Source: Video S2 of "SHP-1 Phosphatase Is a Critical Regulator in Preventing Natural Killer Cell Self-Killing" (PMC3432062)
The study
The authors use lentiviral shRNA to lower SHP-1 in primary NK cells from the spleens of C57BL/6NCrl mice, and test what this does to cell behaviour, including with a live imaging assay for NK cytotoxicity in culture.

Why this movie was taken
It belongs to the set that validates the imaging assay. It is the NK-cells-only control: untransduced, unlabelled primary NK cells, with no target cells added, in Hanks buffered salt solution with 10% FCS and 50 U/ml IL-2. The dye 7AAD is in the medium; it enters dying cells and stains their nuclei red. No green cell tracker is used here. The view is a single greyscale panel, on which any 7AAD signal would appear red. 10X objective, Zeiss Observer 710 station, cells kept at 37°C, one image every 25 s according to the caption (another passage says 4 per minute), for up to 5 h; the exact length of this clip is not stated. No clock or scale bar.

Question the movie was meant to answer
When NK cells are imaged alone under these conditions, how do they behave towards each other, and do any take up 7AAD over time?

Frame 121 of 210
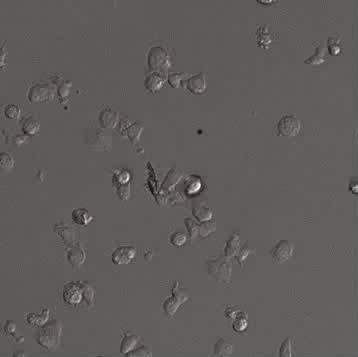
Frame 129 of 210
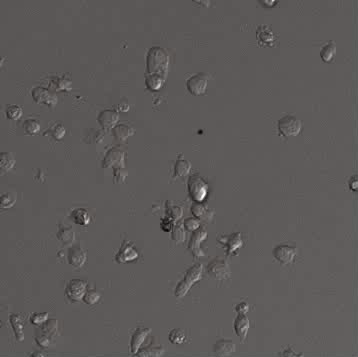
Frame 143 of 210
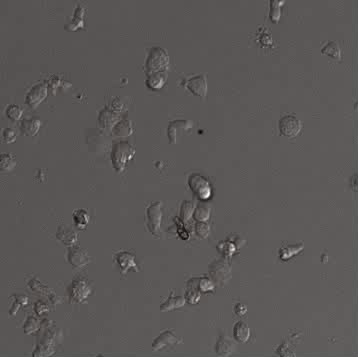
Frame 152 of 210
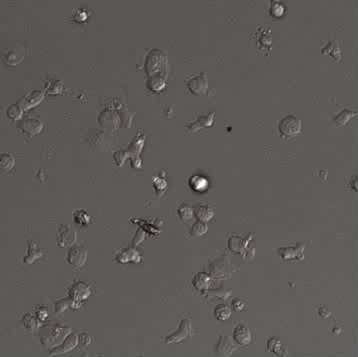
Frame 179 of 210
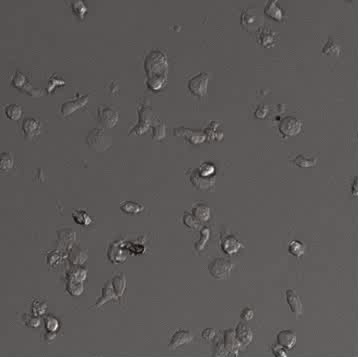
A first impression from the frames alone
A solitary NK cell becomes beaded and shrinks for over 90 frames without visible 7AAD. Seen: the cell is smooth while roving, stops alone, turns lumpy by frame 120, carries a ring of separate beads by about frame 143-156, and is a small remnant by the end. No nuclear dye is evident. Known: apoptotic cells can exclude 7AAD until secondary necrosis. Inference: probable apoptosis that the assay's dye does not count. Earlier close contact with the spread cell leaves delayed injury possible. If common, a 7AAD-only readout would underestimate death of NK cells.

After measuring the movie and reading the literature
NK control cell falls apart; dye cannot judge
In a film meant to show that immune "natural killer" cells do not die when left alone, one crawling cell stops, breaks into a ring of beads and ends as a small remnant as a dying cell would, but the film carries no readable red signal, so it cannot show whether the death dye missed it.

What could not be tested comes first. This movie has no raw 7AAD channel, no caspase or annexin marker and no dye-positive cell, so neither apoptosis nor dye exclusion can be proved from it.

The shape change is real, in 1 of 1 cell followed. A crawling cell that had touched the round spread cell at frames 98-102 moves away at about 7 px per frame and stops near (264,38). It is smooth at frames 114-115, lumpy at 117-118, beaded by 120-122, and carries separate beads at 128-164. By 195-210 it is a small remnant. No crawling resumes, and no brightness jump sits at onset. At least two other cells in the field become granular or fragmented; the total was not counted. Apoptosis-like disassembly is the best reading.

Some numbers are weaker than the pictures. Automatic bead counts do not separate the phases, and texture during beading (5.0-5.6) had been equalled at frames 104-106 while crawling. The footprint ends 32% below its value at onset but only about 15% below frames 112-114, against 10% in a smooth neighbour. Beading therefore rests on inspection, and shrinkage is modest.

'Without visible 7AAD' is true but uninformative. Red excess never exceeds 6, in compression blocks, whereas the YAC-1 killing movie exceeds 120. Figure S2A shows this field as separate DIC and pink-tinted overlay panels, and the movie resembles the DIC panel. The mock control, Video S4, likewise has no readable red.

Outside evidence is mixed. The Figure S2A 7AAD panel near frame 154 is dark over the cell, at unknown contrast. In Video S1 a green target cell blebs with no red above background until at least frame 200 while a neighbour reddens, though green weakens that test and a yellowish tint appears at the end. In Video S5 one fragmented cell looks reddish late. A dye-negative beaded phase is likely but not shown; it would be expected, since viability dyes lag annexin V and beaded disassembly of leukocytes is described.

Injury by the spread cell is a coincidence of timing in one cell. The paper claims no non-specific killing but reports 13.6% apoptotic and 4.3% necrotic mock NK cells by flow cytometry, so background death is no surprise. The practical caution concerns two movies only: absence of red in Videos S2 and S4 is not evidence of no death without the raw channel.

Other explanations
1) Real 7AAD uptake not exported in the video (early secondary necrosis): the movie cannot exclude it; Fig. S2A argues weakly against. About 35%, given death. 2) Reversible blebbing or retraction fibres of a living cell: no crawling resumes in about 90 frames; about 10%. 3) Focus change or codec artefact: brightness jumps at 83, 104 and 181 but none at onset, and a nearby cell stays smooth; below 5% for beading, but focus may explain part of the shrinkage. 4) Delayed killing by the spread cell: contact ended about 15 frames before blebbing and the cell crawled freely between; timing only, n=1, untested; about 10%. 5) Phototoxicity or culture stress versus spontaneous turnover: cannot be separated. 6) Not an NK cell: unlabelled preparation, cannot be excluded.

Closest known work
Nearest opened: PMC5261025 (passages): in live imaging annexin V markedly precedes DRAQ7/YOYO3, and viability dyes mark apoptosis late. Same principle; differs in using induced fibroblasts, not NK cells, and not 7AAD. PMC4490561 (opened, passages): DIC time-lapse of blebbing and beaded apoptopodia in apoptotic monocytes, including spontaneous apoptosis, and in drug-treated T cells; similar shape, but other cells, and strings are not resolved here. PMC3432062 (source, opened): background NK apoptosis by flow cytometry. PMC8289853, PMC4820656, PMC2980494, PMC3464457: search results only, not opened, not used as evidence. Left as new: only that this one control movie contains such a cell, and that its red signal is unreadable.

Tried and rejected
Nearest-object tracking after frame 171 (jumped to a neighbour) and of the spread cell (lost): discarded. Spread-cell window at (288,151): fell on empty field, discarded. DoG peak count and fine texture as bead scores: did not separate beaded from crawling phases. Red blocks over cells as 7AAD: constant-value 16x16 codec blocks, rejected. Video S4 as a dye control: red excess outside its clock never exceeds 0.5 in the frames sampled, so it has no readable red either. Constant 25 s interval: inconsistent with the Fig. S2A clock.

